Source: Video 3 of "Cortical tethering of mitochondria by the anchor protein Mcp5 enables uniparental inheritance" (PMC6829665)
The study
The authors use fluorescence microscopy to ask how mitochondria are inherited during meiosis in fission yeast (Schizosaccharomyces pombe), a species whose two mating partners are of equal size, by labelling the mitochondria of the two parent cells in different colours.

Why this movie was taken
Still images of early and late stages cannot show what happens in between, so mating cells were followed live. It is a cross of two strains with no deletion of the genes under study, PT1650 (h+, Cox4-GFP) and PT1651 (h-, Cox4-RFP). Cox4 is a mitochondrial inner membrane protein; green is the GFP parent's mitochondria and magenta the RFP parent's. Two panels, left and right, show two examples from this same cross; only the left carries the clock. Cells were chosen when about to fuse or already in the early (horsetail) stage of meiosis. Confocal imaging, one frame every 15 min, clock in hours:minutes from 00:00 to 11:45, corrected for bleaching, played at 6 frames per second. No scale bar in the frames.

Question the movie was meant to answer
How are the mitochondria from the two parents distributed within the cell over time during meiosis?

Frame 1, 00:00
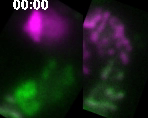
Two fission yeast cells of opposite mating type and equal size are pairing to form a zygote, so both can contribute cytoplasm and mitochondria. Starved h+ and h- cells normally signal with pheromones, fuse at their tips and then join nuclei. The zygotic nucleus sweeps back and forth in the horsetail stage, pulled by dynein on microtubules, before two meiotic divisions and packaging into four spores. Cox4 sits in the inner membrane, so each tag marks one parent's organelles. The cross asks whether the two populations mix, fuse or stay apart, and so which mitochondria each spore could inherit. Cox4 is made in the cytosol and imported, so after cell fusion, new tagged protein could also enter the other parent's mitochondria.

At the start, the populations occupy opposite ends. In the left pair, a dense Cox4-RFP mass is separated from the Cox4-GFP mitochondria by a nearly signal-free zone. The GFP mitochondria there carry almost no RFP even where GFP is brightest, so bleed-through into the RFP channel is small and this pair has probably not yet fused. In the right pair, RFP-marked tubules and fragments extend toward the middle, close to the GFP-marked ones. GFP-marked mitochondria throughout that half already carry RFP at about half the GFP brightness, so this pair has probably fused and exchanged Cox4 or mitochondria before filming. Without a membrane or nuclear marker, I cannot confirm fusion in either pair.

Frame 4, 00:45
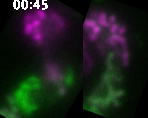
The left pair has probably opened a cytoplasmic connection, because Cox4-RFP signal now lies inside the GFP parent's half. At 00:15 the RFP population was still confined to its own end; by 00:30 it sent a rounded lobe toward the junction, and at 00:45 an RFP patch sits among the GFP-marked mitochondria, part of it carrying both signals. The GFP half's share of the pair's in-focus RFP jumps from about 10% to 27% in that one 15-minute step. Bulk entry of RFP-parent mitochondria explains so sudden a gain better than synthesis and import of new Cox4. The far end of the GFP half still has almost no RFP, so the newcomers have not yet mixed with most of the resident network. The patch is diffuse, so RFP in another compartment such as a vacuole remains possible, and overlap in depth could mimic fusion with GFP mitochondria. Most of the RFP parent's mitochondria stay behind, their dense mass loosening into separate clumps, while the GFP mitochondria gather mainly along one side of their cell.

In the right pair, both populations remodel without trading places. GFP tubules change from separate pieces to a more continuous, branched array whose tip reaches between the RFP arms. Tubule remodelling alone therefore need not mix the two parental populations, at least over 45 minutes.

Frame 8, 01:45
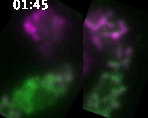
In the left pair, mitochondria that crossed from the RFP parent appear to merge with the resident GFP network. The RFP patch beside the GFP mitochondria is compact at 01:00 and spreads into a structured region with both signals by 01:30, while mitochondria at the far end of the GFP half still show almost no RFP. By 01:45 RFP has appeared on GFP mitochondria along that whole half, roughly doubling at the far end, and it has dropped in the patch, where GFP now dominates. The total RFP in the GFP half hardly changes across this step. Redistribution of what had already crossed, probably by mitochondrial fusion, therefore fits better than import of newly made Cox4, and the signal's place on mitochondria makes a vacuole unlikely. Overlap in depth could still add to the double signal in the patch. The rest of the RFP parent's mitochondria remain at their own end, and little GFP has moved the other way.

In the right pair, an RFP fragment lies next to the GFP tip by 01:15, and by 01:45 the networks look more broken, with double-signal pieces at the boundary. RFP remains on the GFP half's mitochondria and weaker GFP signal appears in the RFP half, as expected once cytosol is shared. Neither main population has crossed in bulk.

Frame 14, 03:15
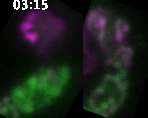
The main parental populations keep reshaping but still hold their own ends, which suggests that something restrains them, probably tethering to the cell cortex. In the right pair, which has probably fused, RFP-parent tubules lengthen along the side of the cell by 02:00 and touch GFP-marked ones at the junction. They then repeatedly change shape there, forming a double-tagged arc at 02:30 and separate pieces by 03:00. By 03:15 many tubules in both halves carry both tags, though the strongest RFP signal stays in the RFP parent's half. Import of new Cox4 from shared cytosol could do this without bulk movement; repeated fusion and fission at the junction could contribute.

In the left pair, the RFP that crossed evens out over the GFP network. At 01:45 it was almost twice as strong near the junction as at the far end; by 03:15 the two are nearly equal, and the double-signal patch has faded into the network while the total barely falls. The patch is therefore diluted, not withdrawn, as expected if the transferred mitochondria fuse and divide with resident ones. Mammalian inner-membrane complexes also take hours to equilibrate (PMC2912852). The remaining RFP mitochondria stay as a crescent along one side, splitting into two clumps only at 03:15, so contents have mixed in the GFP half without the bulk of that population moving.

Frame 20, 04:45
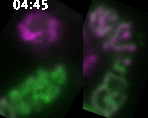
The right pair keeps rebuilding its mitochondria without mixing them in bulk, so repeated contact at the junction is not enough to merge the two populations. RFP-rich tubules curve around a signal-poor space by 03:45–04:00, possibly the nucleus, and their lower edge meets the GFP tip. The arc breaks up by 04:30, and by 04:45 tubules run crosswise, several ending near the cell's side. Those endings fit cortical tethering but do not prove it; Mcp5 is a strong candidate, because it anchors dynein at the cortex in horsetail cells (PMC1885245) and has been reported to anchor mitochondria at the cell poles in meiosis (PMC8129777). Both tags remain on many tubules in each half, yet the junction segment stays GFP-rich, arguing against free mixing by fusion.

In the left pair, an RFP branch points toward the partner at 04:00–04:30, then withdraws, and no second bulk transfer follows. RFP mitochondria now line both sides of their cell, although some may have moved into focus. The RFP that crossed earlier persists evenly along the GFP network at a nearly constant total. GFP signal in the RFP half has crept up since the start without any visible GFP mitochondria crossing, so new Cox4-GFP is probably being imported from shared cytosol.

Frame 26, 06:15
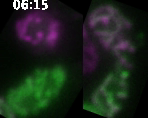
The right pair has moved its parental boundary without dissolving it, so shape changes still outpace mixing. The GFP-rich segment draws back toward its own half by 05:15–05:30. RFP-rich tubules then extend through the junction, hooking at 05:30 and ending beside it by 05:45. The two stay distinct through 06:15. Brief fusion could still occur, because inner membrane complexes can take hours to spread after mitochondria join (mammalian cells, PMC2912852).

Both tags remain on tubules throughout both halves, while neighbouring cells at the edge of this view carry mostly one tag. That weakens bleed-through and supports shared cytosol, with new Cox4 probably imported into both populations.

In the left pair, RFP mitochondria rearrange into a broken ring around a signal-poor space, perhaps a nucleus or vacuole. The GFP network reshapes in place and still carries RFP throughout, though that RFP has begun to fade slowly, perhaps through turnover with no fresh supply from the partner. Weak GFP persists in the RFP half. The two-way exchange supports fusion of this pair, while its main populations still do not cross. No grouping into four has appeared in either pair, so meiotic stage remains unclear.

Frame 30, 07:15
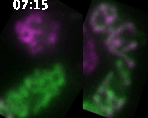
In the right pair, the RFP parent's mitochondria reorganise from an irregular network into two ring-like groups, still joined by tubules. The outer ring clears by 07:00, and by 07:15 a second, incomplete ring encloses a signal-poor space nearer the junction. These spaces may be nuclei separated by a meiotic division, with mitochondria gathering around them as they do when spores form. Without a nuclear marker, vacuoles or chance tubule loops remain possible.

The GFP parent's half forms a loop by 06:45 that opens again by 07:15, so no lasting grouping is clear there. Its GFP-rich junction segment lengthens into a strand beside an RFP-rich tubule, yet each keeps its own dominant tag. Close contact still does not blend the populations.

In the left pair, RFP mitochondria nearly close a ring at 06:30, briefly span its interior at 07:00, then gather mostly on one side. The GFP network stays in place and keeps its weak RFP along its length. Faint GFP in the RFP half increasingly follows the same shapes as the RFP mitochondria, which fits import of Cox4-GFP into them. Shape changes remain confined to each half.

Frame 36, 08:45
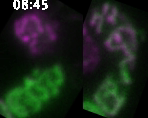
In the right pair, the two parental populations now meet end to end, yet each still keeps its dominant tag. The RFP-rich tubule beside the junction folds into a hairpin at 08:15 and a small loop at 08:30, touching the GFP-rich segment. By 08:45 it has straightened into a strand that runs into that segment through a short double-tagged stretch. This could be a fusion site with Cox4 only starting to spread, but two abutting tips blurred together would look the same.

The outer RFP-parent ring had opened by 07:30 and is now short, roughly parallel tubules, which weakens my reading of two rings around sister nuclei. The arc nearer the junction re-forms by 08:00 and lasts. The GFP parent's half closes into a hollow ring only at 08:45.

In the left pair, RFP mitochondria hold a ring from 08:00, probably around a nucleus or vacuole. Weak GFP now traces the same ring, and weak RFP still runs through the whole GFP network, so both halves carry both tags. Each half nevertheless keeps its dominant tag, and no mitochondria visibly cross the gap between them.

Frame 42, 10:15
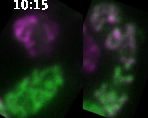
In the right pair, mitochondria at the junction touch, break apart and rejoin, yet the two populations do not blend. The end-to-end contact of 08:45 had already broken up by 09:00, when the GFP-rich segment split and its lower part turned crosswise. The RFP-rich strand curls over the GFP-rich tip at 09:15, then lies across the cell at 09:30. From 09:45 a short piece there has an RFP-rich end and a GFP-rich end. This could be a fission product of a brief fusion in which Cox4 barely spread, although two tightly apposed fragments would look similar.

The RFP parent's mitochondria re-form an outer ring around 09:00–09:15. By 10:15 they are an outer arch, a small inner ring and a group along the cell's side, without clear packaging into four. Ring formation is evidently reversible: the GFP parent's loop also collapses into a compact mass, so such loops are poor markers of nuclei.

In the left pair, the RFP ring opens into a crescent facing a weaker arc. The faint second tag stays on the mitochondria of both halves and changes little, so remodelling proceeds without further bulk transfer.

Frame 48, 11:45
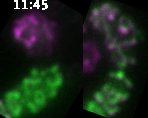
The right pair reaches the end of the movie with its parental mitochondria still largely segregated, despite another round of contact. RFP-parent tubules open their small inner ring by 10:30 and build a larger loop by 10:45. At 11:00 a tubule from this loop meets a chain of GFP-rich mitochondria at the junction. The chain breaks by 11:15, leaving a small GFP-rich piece that an RFP-parent tubule reaches by 11:30 and still touches at 11:45. Local transfer or fusion is possible, but no bulk invasion follows. Two RFP-rich foci persist while double-tagged tubules rearrange around them, so Cox4 is not spreading evenly; they could be compact mitochondria or degraded material.

In the left pair, the RFP crescent curls into a ring and the GFP network grows clumpier. Both halves still carry the other parent's tag weakly, the lasting trace of early RFP transfer and slow GFP gain, yet each keeps its dominant tag.

In other wild-type zygotes, nuclear fusion to the end of meiosis II takes about 4.5 h (PMC8061692), so both pairs have had time for the divisions, but neither visibly packages four spores. If these arrangements last, spores nearest each end would probably inherit mainly that parent's mitochondria.

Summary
Mating fission yeast normally join two equal cells into a zygote, in which mitochondria can move, divide and fuse. Cox4 marks each parent's inner membranes, but new Cox4 can also be imported across parental lines once cytosol is shared. In the left pair, the GFP mitochondria carried almost no RFP until RFP-parent material entered their half at 00:45, bringing that half's share of the pair's in-focus RFP from about 10% to 27%. It stayed near the junction until 01:30, appeared along the whole GFP network by 01:45 and was nearly even by 03:15, with little change in total. Transfer of some mitochondria followed by fusion with resident ones is the likeliest cause. GFP in the RFP half instead rose slowly, about doubling by the end. In the right pair, GFP-half mitochondria already carried RFP at 00:00, so this pair had probably fused before filming. Its mitochondria rebuilt continually: RFP-rich tubules met the GFP-rich tip at 08:45, separated by 09:00 and made contact again around 11:00–11:45. Each half of both pairs kept its dominant tag. Neither pair visibly formed four spores, and meiotic stages could not be identified.

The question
The movie answers partly. In both pairs the main parental populations stay at opposite ends to 11:45, although both halves come to carry both tags. The left pair shows that separation is not absolute: some RFP-parent mitochondria probably crossed soon after fusion and their contents spread through the GFP network, after which no further bulk transfer was visible. In the right pair, RFP-rich and GFP-rich mitochondria remain distinct at 06:15, 08:45 and 11:45. Segregation of the main populations is therefore better supported than separation of their contents. Without cell-outline, nuclear or spore markers, and in one focal plane, the movie cannot show segregation through both divisions, what each spore inherits or what restrains the mitochondria. Other work reports that Mcp5 anchors mitochondria at the poles, and that crosses of natural isolates sometimes give spores with mixed mitochondrial genomes (PMC8129777).

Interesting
1. The two tags cross differently. In the left pair RFP arrives in one step at 00:45 and spreads at a steady total, whereas GFP in the RFP half climbs over hours. In the right pair the GFP half's RFP share stays near one third throughout, while the GFP share in the RFP half rises from about 28% to 47%. Early transfer of mitochondria in one direction plus slow import in the other could explain both. Confidence is moderate for the left pair, low for the right. Swapping the tags and blocking translation after fusion would test this.

2. Contact does not always mean mixing. Transferred RFP blended with the left pair's GFP network between 01:30 and 03:15, yet junction mitochondria in the right pair repeatedly touch and keep their dominant tags, notably at 08:45 and 11:45. Fusion may be more active early, or anchored mitochondria may fuse less. I am confident of close contact, not of fusion there. Photoactivating a matrix protein in one parent would reveal content transfer, and deleting the fusion protein Fzo1 should abolish it.

3. Compact RFP-rich foci persist in the right pair's RFP half at 06:15, 08:45 and 11:45 while double-tagged tubules change around them. They could be mitochondria that exchange poorly, or degraded material in vacuoles, where RFP usually outlasts GFP. Confidence is low. A vacuole marker, a membrane-potential dye and loss of autophagy would separate these.

